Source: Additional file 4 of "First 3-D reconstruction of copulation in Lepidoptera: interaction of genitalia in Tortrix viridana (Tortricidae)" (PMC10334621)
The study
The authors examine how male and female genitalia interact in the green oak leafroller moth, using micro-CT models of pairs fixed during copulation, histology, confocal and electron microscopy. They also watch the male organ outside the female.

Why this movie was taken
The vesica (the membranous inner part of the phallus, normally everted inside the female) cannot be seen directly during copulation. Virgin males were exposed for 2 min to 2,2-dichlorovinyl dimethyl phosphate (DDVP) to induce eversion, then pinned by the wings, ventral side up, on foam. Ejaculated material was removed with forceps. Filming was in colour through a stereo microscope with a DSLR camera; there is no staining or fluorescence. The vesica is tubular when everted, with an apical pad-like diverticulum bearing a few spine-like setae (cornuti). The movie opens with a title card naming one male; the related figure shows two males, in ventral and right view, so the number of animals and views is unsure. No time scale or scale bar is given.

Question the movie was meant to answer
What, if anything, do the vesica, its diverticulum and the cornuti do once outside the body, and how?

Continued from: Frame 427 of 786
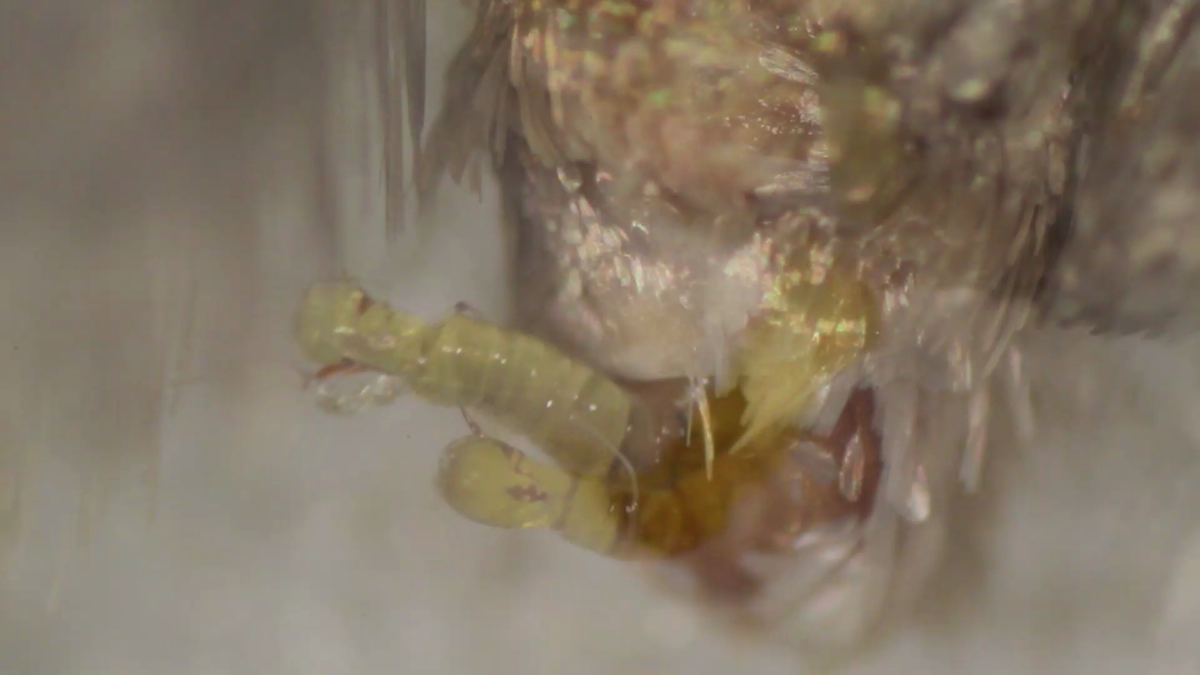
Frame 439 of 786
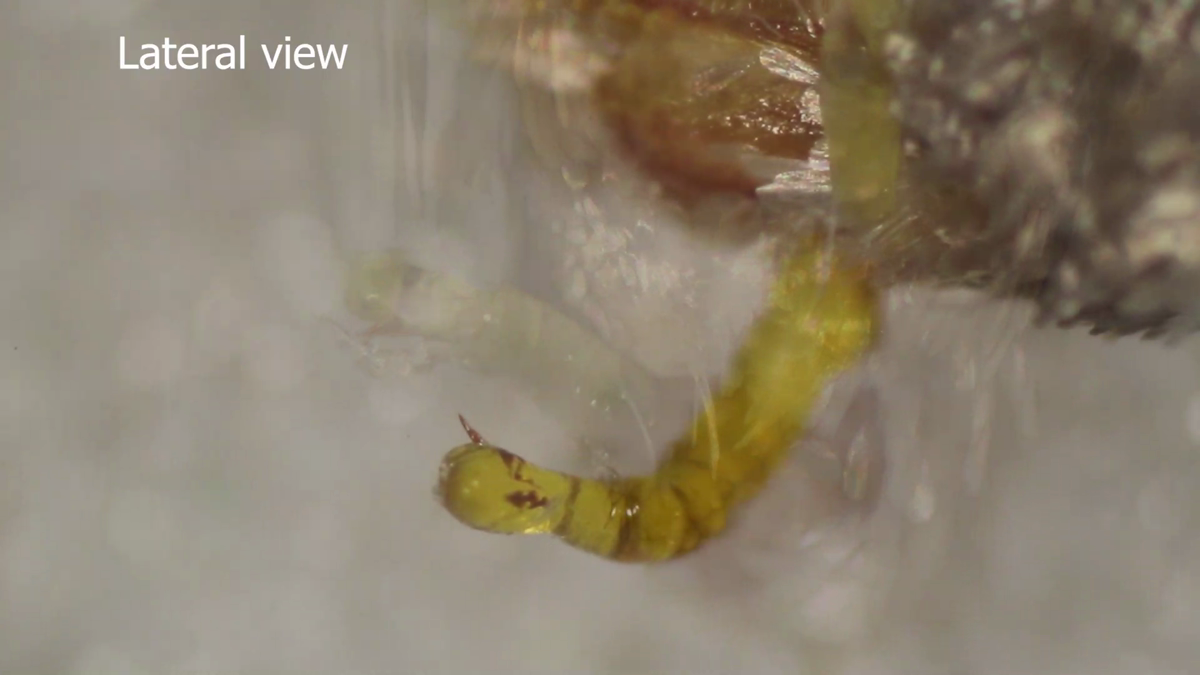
The first vesica keeps drifting back toward the abdomen as its clip fades. Shaft and tip travel together, with no clear widening, which extends the return stroke and still fits rotation of the whole organ by phallic muscle or by elastic recoil.

The incoming clip, labelled lateral view, shows a vesica from the side, though whether it is the same male is not stated. This organ holds its posture over these few frames, arching well away from the body and turning sharply partway along. Transverse folds crowd the distal part, where flexible cuticle could shorten on one side and let the tube bend like a hose. The rounded end beyond a slight constriction is probably the diverticulum in profile. It carries tanned patches and a dark spine, most likely a cornutus, standing out on the inside of the curve. The spine keeps its angle to the tip, so it is projecting passively for now. A steady curve could reflect sustained muscle pull, internal pressure or built-in cuticle shape.

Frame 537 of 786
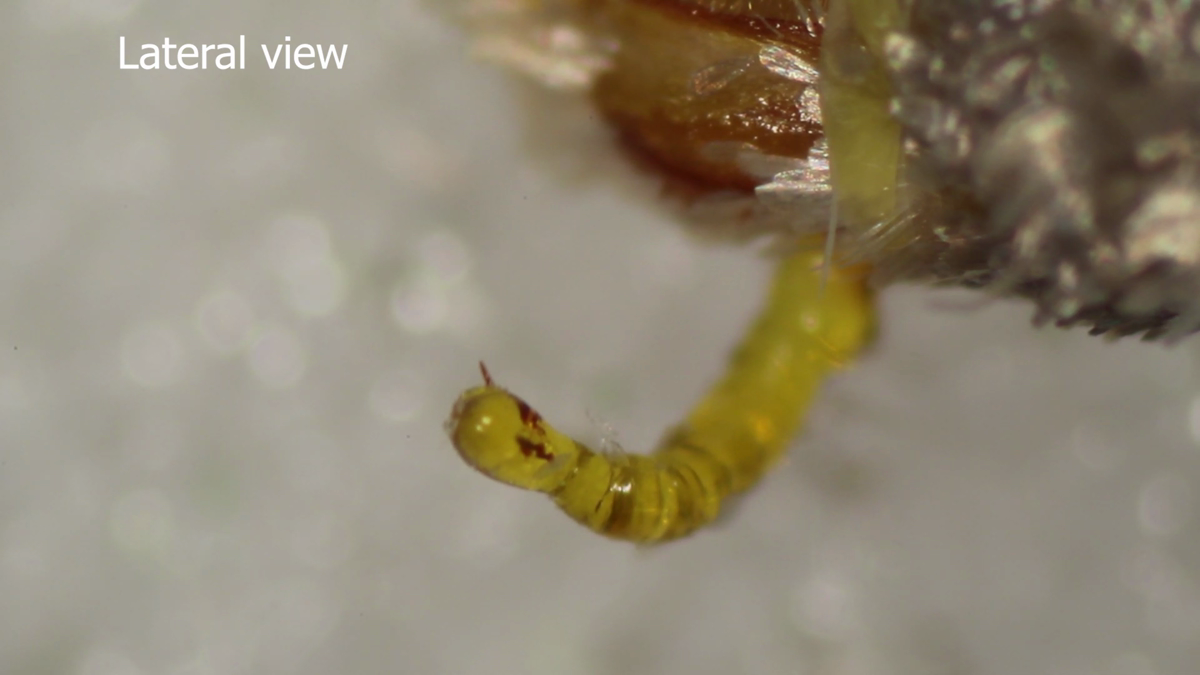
The vesica curls its distal part toward the genital base in two steps, then uncurls, which is the clearest sign so far that the tube deforms itself. After resting for about forty-five frames, the tip rises roughly halfway within ten, sinks partly back, and then rises again to full curl over another ten. It falls most of the way back within about sixteen. The root, genital cuticle and abdomen stay in place throughout, so swinging of the phallus cannot explain this stroke. The brief sag and renewed rise suggest two bouts of muscle activation, not one steady pull.

The transverse folds deepen and crowd at the bend, and the bend itself draws nearer the root. The flexible cuticle therefore seems to shorten as well as bend, though tilt could exaggerate this. A muscle inside the tube, attached nearer the tip, would probably do this, with fluid pressure and elastic cuticle re-extending it. In a notodontid moth, retractor muscle does lie inside the phallic tube (PMC12407467). The proximal shaft keeps its width to within a few percent where it remains in view, so the curl is not a general inflation.

The diverticulum turns as it rises, shifting its dark patches toward the inner side and hiding the probable cornutus. The spine reappears on return at a similar angle, which suggests it is carried passively, perhaps to press or scrape the female's wall.

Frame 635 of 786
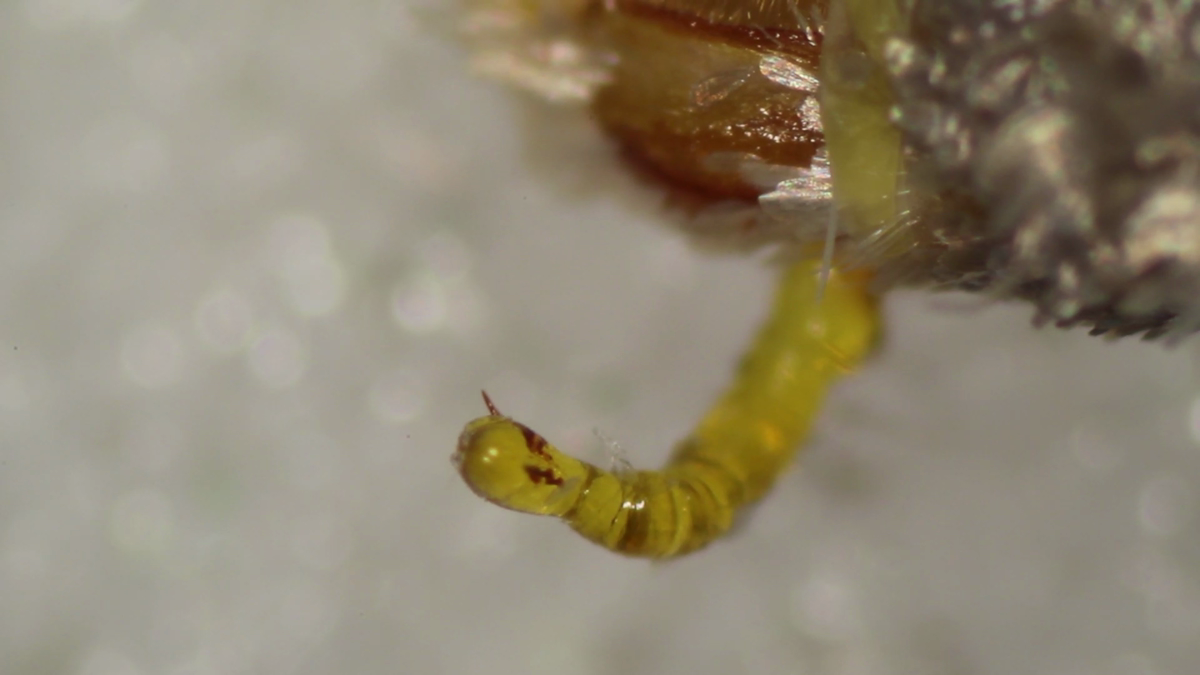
The vesica repeats the curling stroke and recovers almost the same open arch, so this is a repeatable movement rather than a single spasm. It first finishes uncurling and rests briefly. The distal part then flips up within about ten frames until its tip overlaps the dark genital cuticle, without the pause that interrupted the earlier curl. After a few frames at full curl it lowers most of the way over roughly twenty-five, then settles ever more slowly. Closing is thus much faster than opening. That asymmetry fits active muscle pull followed by passive recoil of elastic, damped cuticle and fluid, though a slowly fading muscle contraction would look similar.

The root and abdomen again stay put while the folds crowd and the bend moves rootward, supporting a muscle inside the tube that pulls on its distal part. The shaft nearest the root keeps its width to within a few percent, so the stroke does not depend on inflating this part of the tube. Blur and tilt leave the bend itself harder to judge.

At full curl, slender dark spines, probably cornuti, stand off the root-facing side of the diverticulum. The spine seen at rest reappears at its former angle, so turning of the tip could explain both views.

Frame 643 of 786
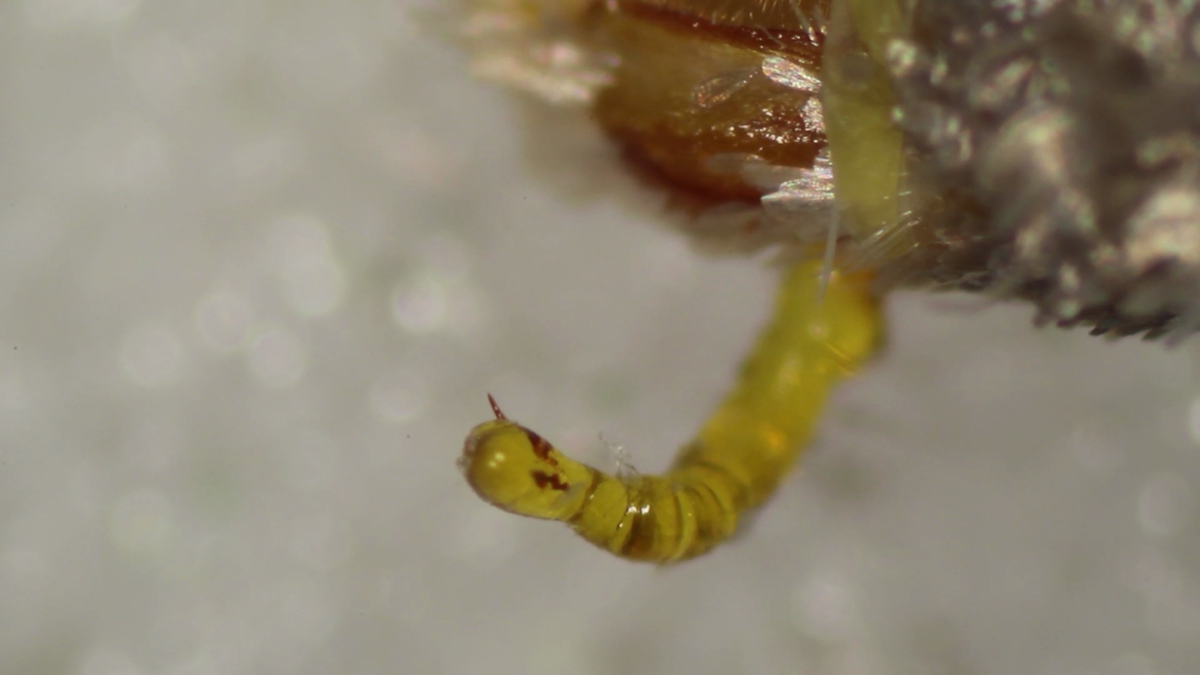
The vesica rests in its open arch between strokes, with no new curl. The tip and bend still creep by about a hundredth of the organ's length, the proximal shaft by roughly half as much, and the root hardly more than the abdomen. The creep continues the slow settling that followed the last curl, so the organ is probably still relaxing about an almost fixed root, through elastic and fluid damping or fading muscle tone. The curvature, fold spacing and shaft width do not visibly change.

The tube stays rounded and firm instead of sagging or collapsing, so fluid pressure and elastic cuticle probably hold this posture with the curling muscle relaxed, although steady low muscle tone would look the same. The probable cornutus and the tanned patches keep their positions on the diverticulum, so neither the spine nor the pad moves on its own during the rest.

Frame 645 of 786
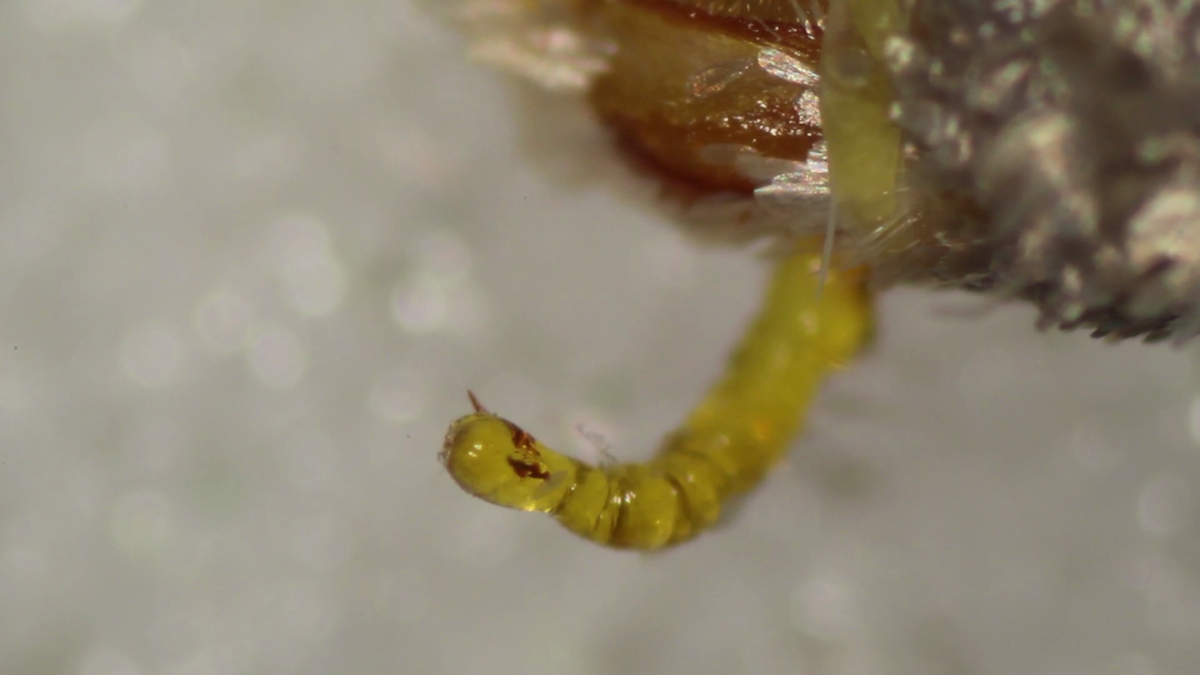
The vesica takes up a slightly different posture in its open arch, but the change appears in a single frame and then holds, so it may be a cut in the clip and not a twitch. Background and abdomen barely shift, so the camera view is unchanged and the organ really differs. Speed and intermediate movement cannot be read.

Tip and bend both sit a little farther from the root and nearer the level of the genital base. The root and genital cuticle shift less in a similar direction, so part of the change is the whole organ being carried, probably by phallic muscle. The tube wall has also refolded: several fine folds at the bend give way to fewer, wider-spaced segments with one deep crease. That suggests some release of local shortening, from muscle relaxation or fluid redistribution, without clear widening of the shaft.

The tanned patches turn slightly with the diverticulum, and the probable cornutus keeps nearly the same angle, again carried passively.

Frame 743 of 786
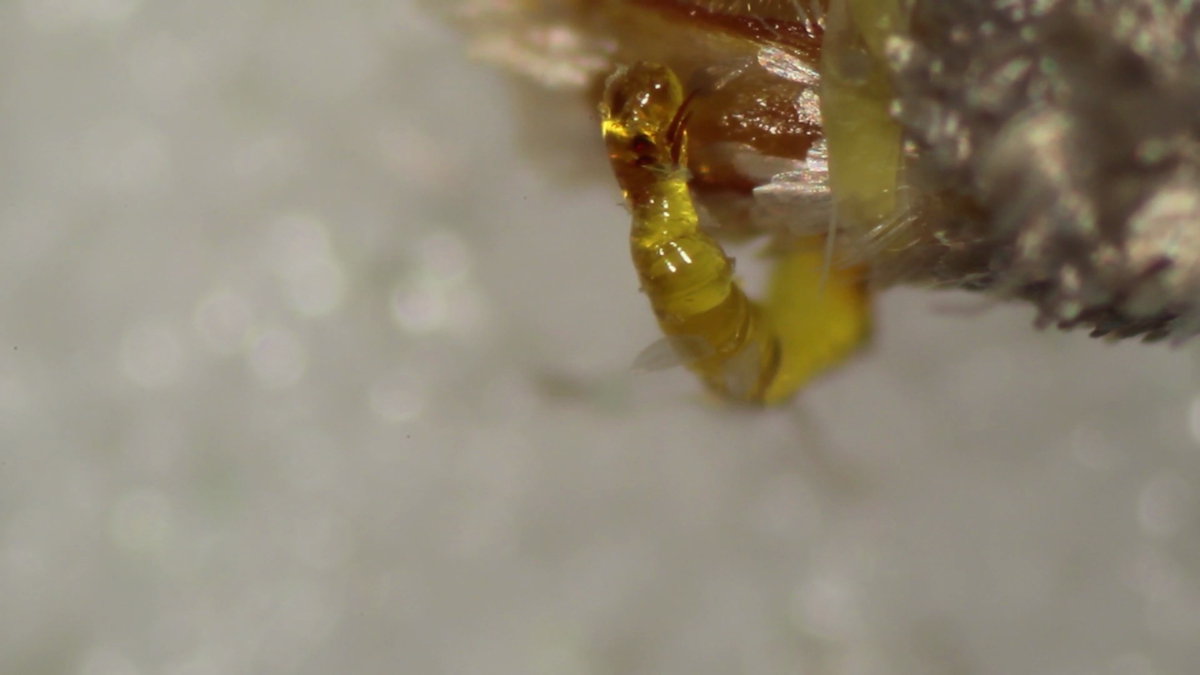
The vesica makes two closely similar curls, strengthening the case for a repeatable stroke built into the organ. After about twenty frames in the open arch, the distal part flips up within about ten frames until the diverticulum overlaps the dark genital cuticle. It stays near full curl for another ten, uncurls mostly over about twenty, settles slowly, then flips up again just as fast and remains flexed. The second curl goes slightly deeper, so it is a new stroke and not repeated footage. Fast closing and slower opening again fit muscle pull followed by recoil.

Root and abdomen stay put while the bend travels rootward and the folds tighten there. This supports an internal muscle pulling the distal tube, with fluid pressure and elastic cuticle opening it again. The part beyond the bend grows longer as the part before it shrinks, so some of the shortening I inferred may be just this shift of the hinge.

When curled, two slender dark spines stand out from the root-facing side of the diverticulum. They are probably cornuti; rotation could reveal them without active erection. Inside a female, such a stroke might drag or press spines against her wall.

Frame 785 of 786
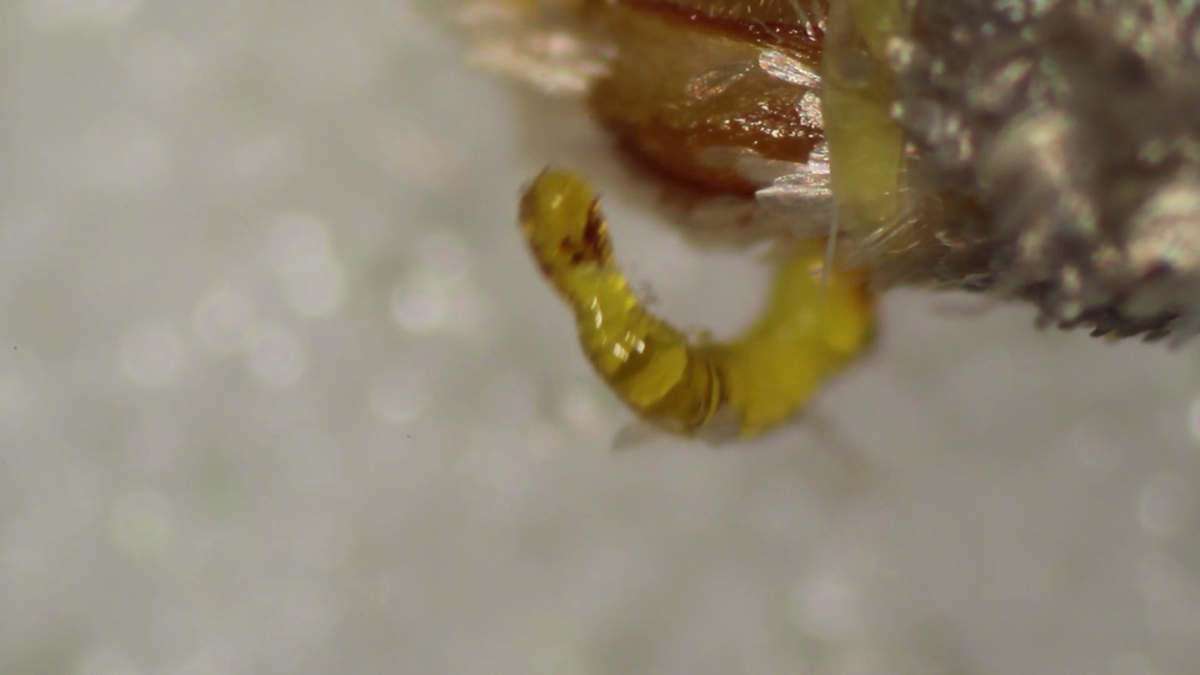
The vesica begins to open but reverses partway, so its curl can be graded and is not all-or-none. It holds full flexion for about six frames and drops partway over the next twelve. It then curls again, less far, within about six, holds for another ten or so, and finally drops back to the same part-open posture, with the abdomen and genital cuticle still. Elastic recoil alone would not reverse direction, so the internal muscle I inferred was probably re-activated under DDVP before it had fully relaxed, although a fluid-pressure change could contribute. The first curl in this view was interrupted in much the same way.

As the tube opens, the tight hinge spreads into a smoother curve while the shaft near the root keeps its width, again favouring bending over inflation. The resting arch is not regained before the movie stops.

The slender dark spines, probably cornuti, stand farthest from the diverticulum at full curl and look closer to it at partial curl. Membrane tension could tilt them, but rotation and blur could do the same. The movie therefore ends showing that the vesica bends actively and repeatedly, with independent spine movement unproven.

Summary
The vesica is a thin cuticular tube that normally works inside the female. DDVP prolongs acetylcholine action at central synapses, so excess motor output probably drove what we saw. No time scale is given, so times are frame numbers.

The title fills roughly the first 100 frames, and the vesica is already everted when it appears, so eversion itself was not filmed. In the first clip (about 111–439) the organ alternates holds, outward sweeps and quick headward strokes, from lying close along the abdomen (127) to standing nearly perpendicular to it (381). The dark genital cuticle draws back as headward strokes begin (by 119, about 207, 281) but stays still during most of the outward sweeps. In the last headward stroke (411–419) the tube's base shifts with little cuticle movement. In the lateral clip, which may show another male, the distal tube curls toward the genital base and reopens over a still root. The first curl comes in two steps (485–515). Three later ones close in about ten frames (561–571, 663–673, 721–731) and reopen more slowly. A partial uncurl with re-flexion ends the movie, part-open (785).

Two actions therefore seem to combine: swinging at the root and bending within the tube. Fluid pressure and elastic cuticle probably restore the open shape.

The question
The movie answers this partly. It clearly shows that the everted vesica moves repeatedly: it swings from its root (117–127, 185–289, 359–419) and curls itself while root and abdomen stay still (485–535, 561–635, 663–785). The diverticulum turns and is carried with the tip. The cornuti probably ride passively, since the likely spine returns at a similar angle (537, 635). Two slender spines stand off the diverticulum more at full curl (575, 673, 743) than at shallower curl (515, 767). Independent opening of the pad or erection of a spine is not shown, because rotation and focus could explain those appearances.

How it moves is inferred. The shaft near the root keeps its width to within a few percent while the tube bends, which favours muscle acting on a fluid-filled tube, and retractor muscle lies inside the phallic tube of a notodontid moth (PMC12407467). But no muscle or pressure is visible here. DDVP also leaves natural timing and function inside the female open.

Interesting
First, the hinge travels rootward, by roughly a third of the organ's length, as the tube curls and its folds crowd (485–515, 561–575, 663–743). Pleated cuticle may let one muscle bend different stretches of tube. I am fairly sure of the folding but unsure of the cause. Micro-CT of vesicae fixed open and curled, with muscle staining, would test it.

Second, the curl can stop and reverse: the first one sags partway before completing (495–505), and the last uncurling is interrupted by re-flexion (761–767). This suggests graded or repeated motor recruitment and not a simple twitch with recoil. Confidence is moderate, because playback speed is unknown. Recording from genital nerves during timed filming, then cutting them, would test it.

Third, the tube closes fast, reopens slowly and settles to almost the same arch (by 635), suggesting a resting shape stored in cuticle and fluid pressure. In the related leafroller genus Clepsis, everted vesicae of collection specimens are also bent, by about 110–130° (PMC6848236), so living muscle is not needed for a curve. Confidence is moderate, since steady muscle tone could do the same; the posture jump at 645 is probably an edit. Bending relaxed, isolated vesicae at controlled internal pressures, and mapping resilin, a rubber-like cuticle protein, would separate these explanations.

